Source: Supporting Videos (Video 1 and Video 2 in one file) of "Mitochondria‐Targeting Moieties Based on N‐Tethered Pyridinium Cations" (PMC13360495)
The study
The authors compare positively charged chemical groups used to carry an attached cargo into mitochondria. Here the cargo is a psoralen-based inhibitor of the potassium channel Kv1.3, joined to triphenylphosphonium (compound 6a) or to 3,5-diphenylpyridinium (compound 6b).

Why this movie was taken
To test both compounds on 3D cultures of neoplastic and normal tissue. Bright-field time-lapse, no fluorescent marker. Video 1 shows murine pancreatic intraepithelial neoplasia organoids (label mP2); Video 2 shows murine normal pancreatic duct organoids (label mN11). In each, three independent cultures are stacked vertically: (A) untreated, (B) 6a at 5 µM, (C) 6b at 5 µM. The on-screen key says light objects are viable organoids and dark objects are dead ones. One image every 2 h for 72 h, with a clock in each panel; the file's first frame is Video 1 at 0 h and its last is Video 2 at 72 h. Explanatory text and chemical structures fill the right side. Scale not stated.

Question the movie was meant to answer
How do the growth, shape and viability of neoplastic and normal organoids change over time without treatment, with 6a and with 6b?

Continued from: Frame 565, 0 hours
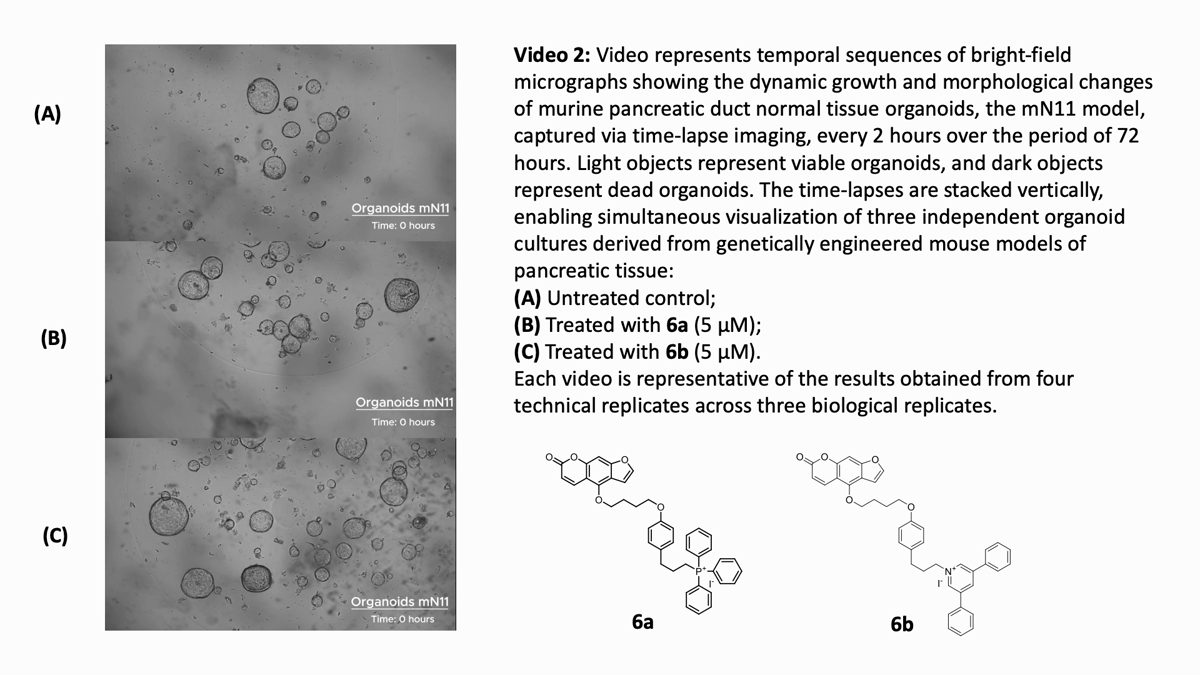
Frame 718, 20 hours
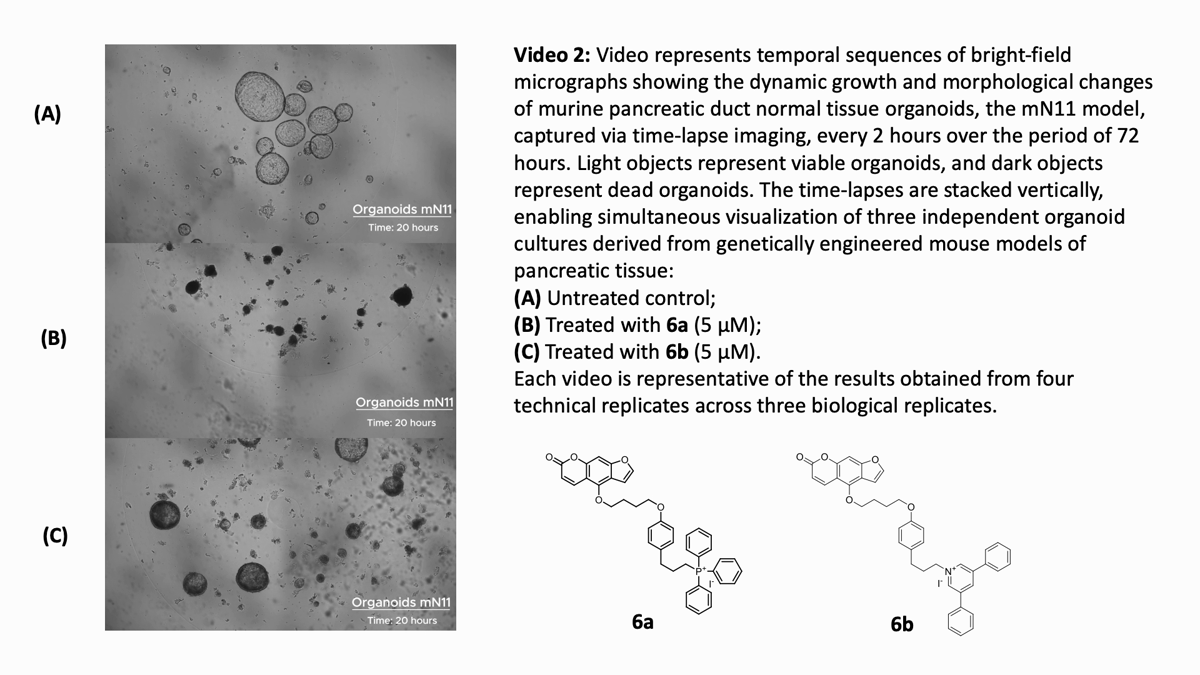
Normal duct epithelium is not spared: both compounds make it fail, while untreated cysts keep secreting and probably dividing. Most untreated cysts widen about 1.4- to 1.7-fold, and the largest becomes oval as it presses toward its neighbours. One small untreated cyst at the top of the group shrinks from 16 hours and is crumpled at 20, so normal epithelium also loses its seal spontaneously.

Under 6a, cysts still look largely inflated at 2 hours, but by 6 most are dense bodies. One member of a touching pair, with a dark internal mass, and two cysts at the field's upper edge stay translucent at 6 hours and shrink into dense bodies by 10 to 12; nothing recovers afterwards. This matches the neoplastic timing, so nothing points to tumour-selective killing at 5 µM, though bright-field cannot say which target is hit.

Under 6b, several small cysts darken first. The largest holds its width to 10 hours, then within 2 hours darkens and loses a quarter of its diameter, more than half its volume, and stays round at that size. The darker lower cyst instead becomes opaque without shrinking, so its wall or lumen changes before fluid is lost. One cyst at the field's edge remains inflated and pale at 20 hours. Slower uptake could explain the lag, but so could less compound per cell in this crowded culture.

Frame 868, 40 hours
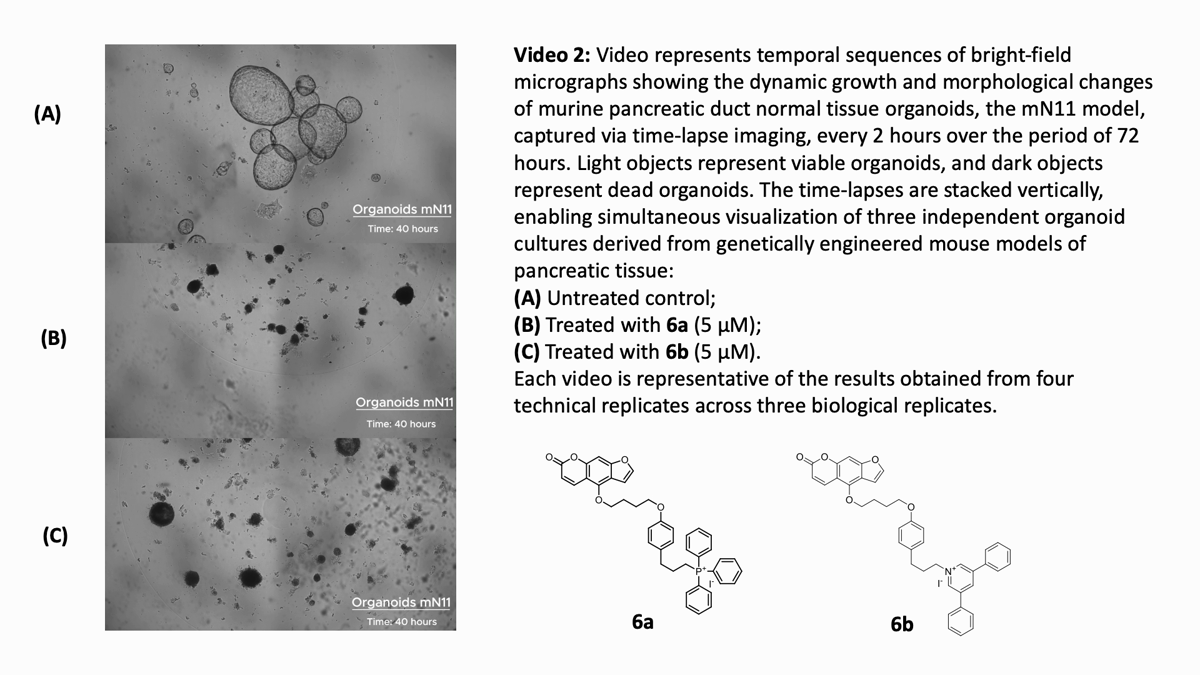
Under 6b, the normal duct epithelium now completes its failure. The larger of the two lower cysts, opaque but full-sized at 22 hours, is dense and ragged by 26. It loses about a quarter of its width, over half its volume, which suggests the weakened wall gave way. Its smaller neighbour shrinks gradually, while the left-hand cyst, which had already lost half its volume, holds until 36 hours, then contracts and darkens by 40. Only the larger lower cyst clearly became opaque before losing fluid. The pale edge cyst darkens and then shrinks, so it was delayed rather than resistant. Under 6a, the bodies stay dense.

Untreated normal cysts mostly keep enlarging, but two lose fluid and reseal. The crumpled top cyst is round again by 24 hours and grows, then loses a quarter of its width between 34 and 36 and starts to refill. The lower right cyst shrinks by about a fifth between 20 and 22 hours, then stays inflated. Its shared wall with the cyst above fades from about 28 hours and is gone by 40, leaving one angular outline with the outer rim intact. The two have therefore very probably fused, as pancreas organoids in contact often do [PMC7903752]. Elsewhere outlines simply cross, so those cysts overlap in depth.

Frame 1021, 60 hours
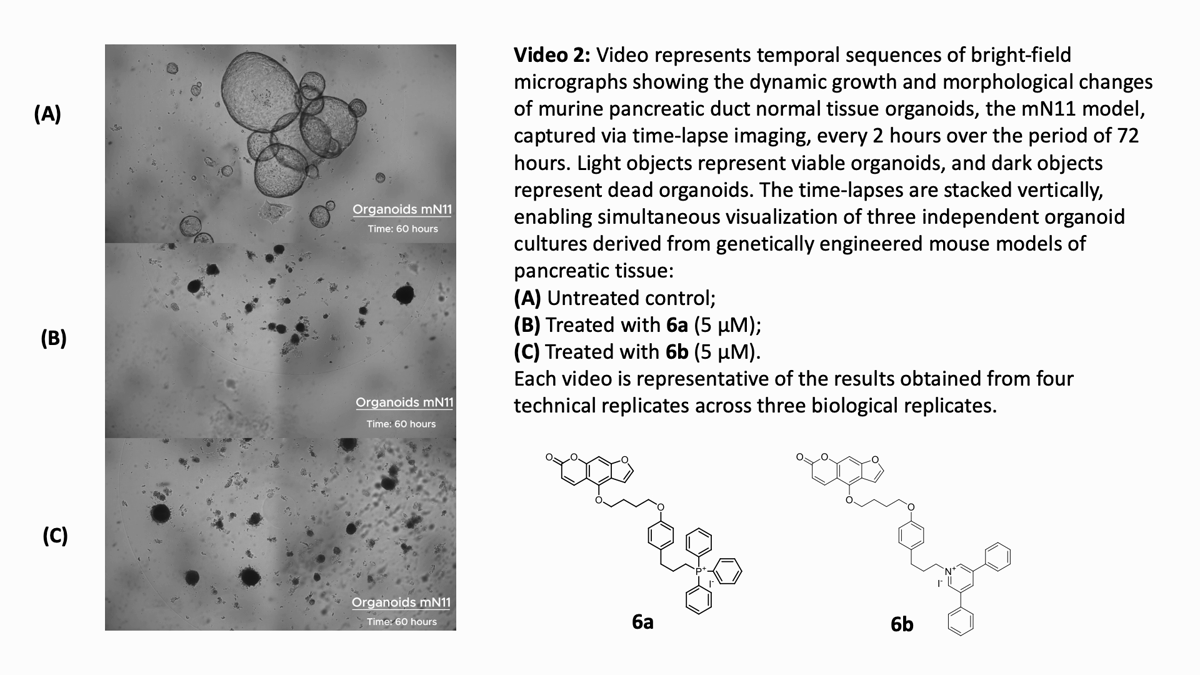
The normal duct epithelium still generates and holds pressure when untreated. The largest cyst and the one at the bottom of the cluster widen by roughly a quarter and a fifth, about doubling in volume, with thin rims, so secretion, sealing and probably proliferation continue. The large right-hand cyst loses its angular lower end and becomes round, which supports fusion: pressure in one shared lumen smooths the join. The small outline at its lower rim is a third cyst that already lay beside the pair.

Other untreated cysts lose fluid. The small one at the cluster's right edge swells to 44 hours, then falls by about a third and darkens by 60, in steps. Between 54 and 56 hours the cyst behind the top of the cluster loses over a quarter of its width, and an isolated one below loses about a fifth and darkens, then is almost back to its former size and paler by 60. Loss, darkening and refilling are thus normal behaviour of living walls here, and need no crowding.

Under 6b, the left-hand body contracts by about another fifth, and the edge body also compacts, as remaining luminal space is lost. The 6a bodies do not change. Neither treated culture recovers.

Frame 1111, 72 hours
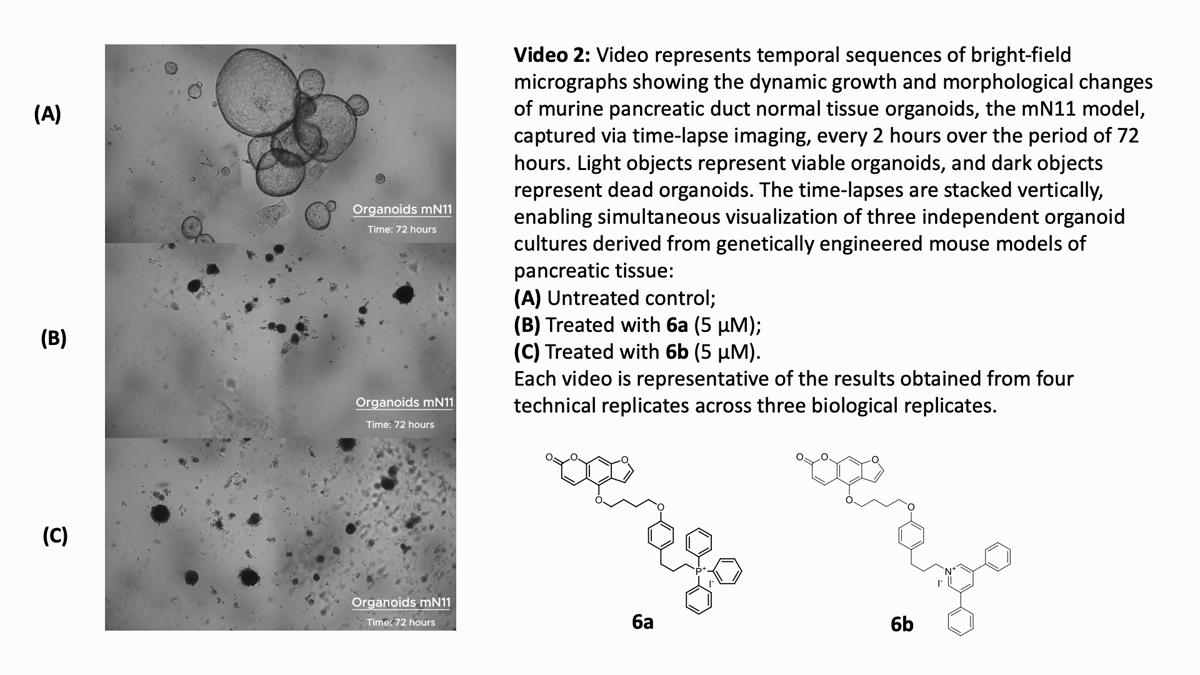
Untreated normal duct epithelium ends the series partly leaking and partly refilling. The bottom cyst of the cluster loses about a sixth of its width, over a third of its volume, between 60 and 64 hours, with a thicker rim, then steadily regains about half of that width by 72, which fits a leak that closed. The small cyst at the cluster's right edge, dark and shrunken at 60 hours, gradually becomes paler and slightly wider, and the isolated cyst below, which had also darkened and shrunk, ends wider than before. Their darkening was reversible and did not mark death.

The largest cyst still widens by just under a tenth, slower than before. The pale cyst behind the middle of the cluster instead contracts from about 66 hours, and the one behind the top stays small and dark. The darker zones inside the cluster therefore combine stacked walls with walls thickening as these cysts deflate, and whether they would recover is not seen.

The 6a and 6b bodies remain dense and unchanged. Against controls able to re-inflate, this argues for lasting loss of function and, with the key, death. At 5 µM neither compound visibly spares normal duct.

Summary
Pancreatic duct organoids are hollow epithelial cysts. Energy-dependent ion transport draws fluid into the lumen and tight junctions retain it, so staying inflated needs living, well-sealed cells.

Most larger untreated neoplastic cysts widened 1.6- to 1.7-fold by 22 hours. They then diverged: some stayed pale and inflated to 72 hours, others lost fluid and refilled, and a few ended as dark bodies. Most untreated normal cysts widened about 1.4- to 1.7-fold by 20 hours and continued more slowly. Several lost fluid suddenly and re-inflated, one twice, and two touching cysts very probably fused between 28 and 40 hours.

Under 6a, large neoplastic cysts lost fluid within 2 to 4 hours and the culture was dense by 10; most normal cysts were dense by 6. Under 6b, the neoplastic edge cyst lost a third of its volume by 2 hours, but cysts darkened mainly by 16 hours. Normal cysts darkened unevenly and some collapsed only at 26 to 40 hours. No treated body re-inflated. Mitochondrial failure is a plausible cause but was not imaged.

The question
The movie answers clearly for growth and shape, and partly for viability and selectivity. Without treatment, both tissues enlarge as cysts that swell, leak and often reseal, though several neoplastic ones fail for good. With 5 µM 6a or 6b, both collapse into dense, non-recovering bodies, 6a faster. The neoplastic frames at 0, 22 and 62 hours and the normal frames at 20 and 72 hours show this; 6b's lag is clearest in the normal culture at 20 hours. Neither compound visibly spares normal duct at this dose, but lower doses could differ. Death rests on the key and lack of recovery. The movie shows no carrier-only or cargo-only control, so it cannot assign the effect to Kv1.3 or mitochondria.

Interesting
First, darkening and fluid loss are separable. One normal cyst under 6b turned opaque over about 12 hours at full size and only then collapsed. The largest normal cyst under 6b darkened in the same 2 hours as it lost over half its volume, and large neoplastic cysts under 6a also did both together. Sealing may fail early in one case and cells shed or die first in the other. I am fairly sure of the sequences, but not of their cause. Test both compounds on size-matched cysts with luminal dextran, a membrane-potential dye and a death dye.

Second, darkness did not always mean death: untreated cysts of both tissues darkened as they deflated and later refilled. I am sure of this; a viability dye would separate slack or thick walls from dying ones. What treatment removes is recovery.

Third, saw-tooth swelling occurs in both tissues, as known in pancreas organoids [PMC7903752], but collapse into dark bodies without recovery was clear only in untreated neoplastic cysts. Weaker repair, greater size or crowding could explain that, and some normal cysts were still shrunken at 72 hours. I am unsure, with one field each. Match density and size, puncture cysts with a laser and time resealing.

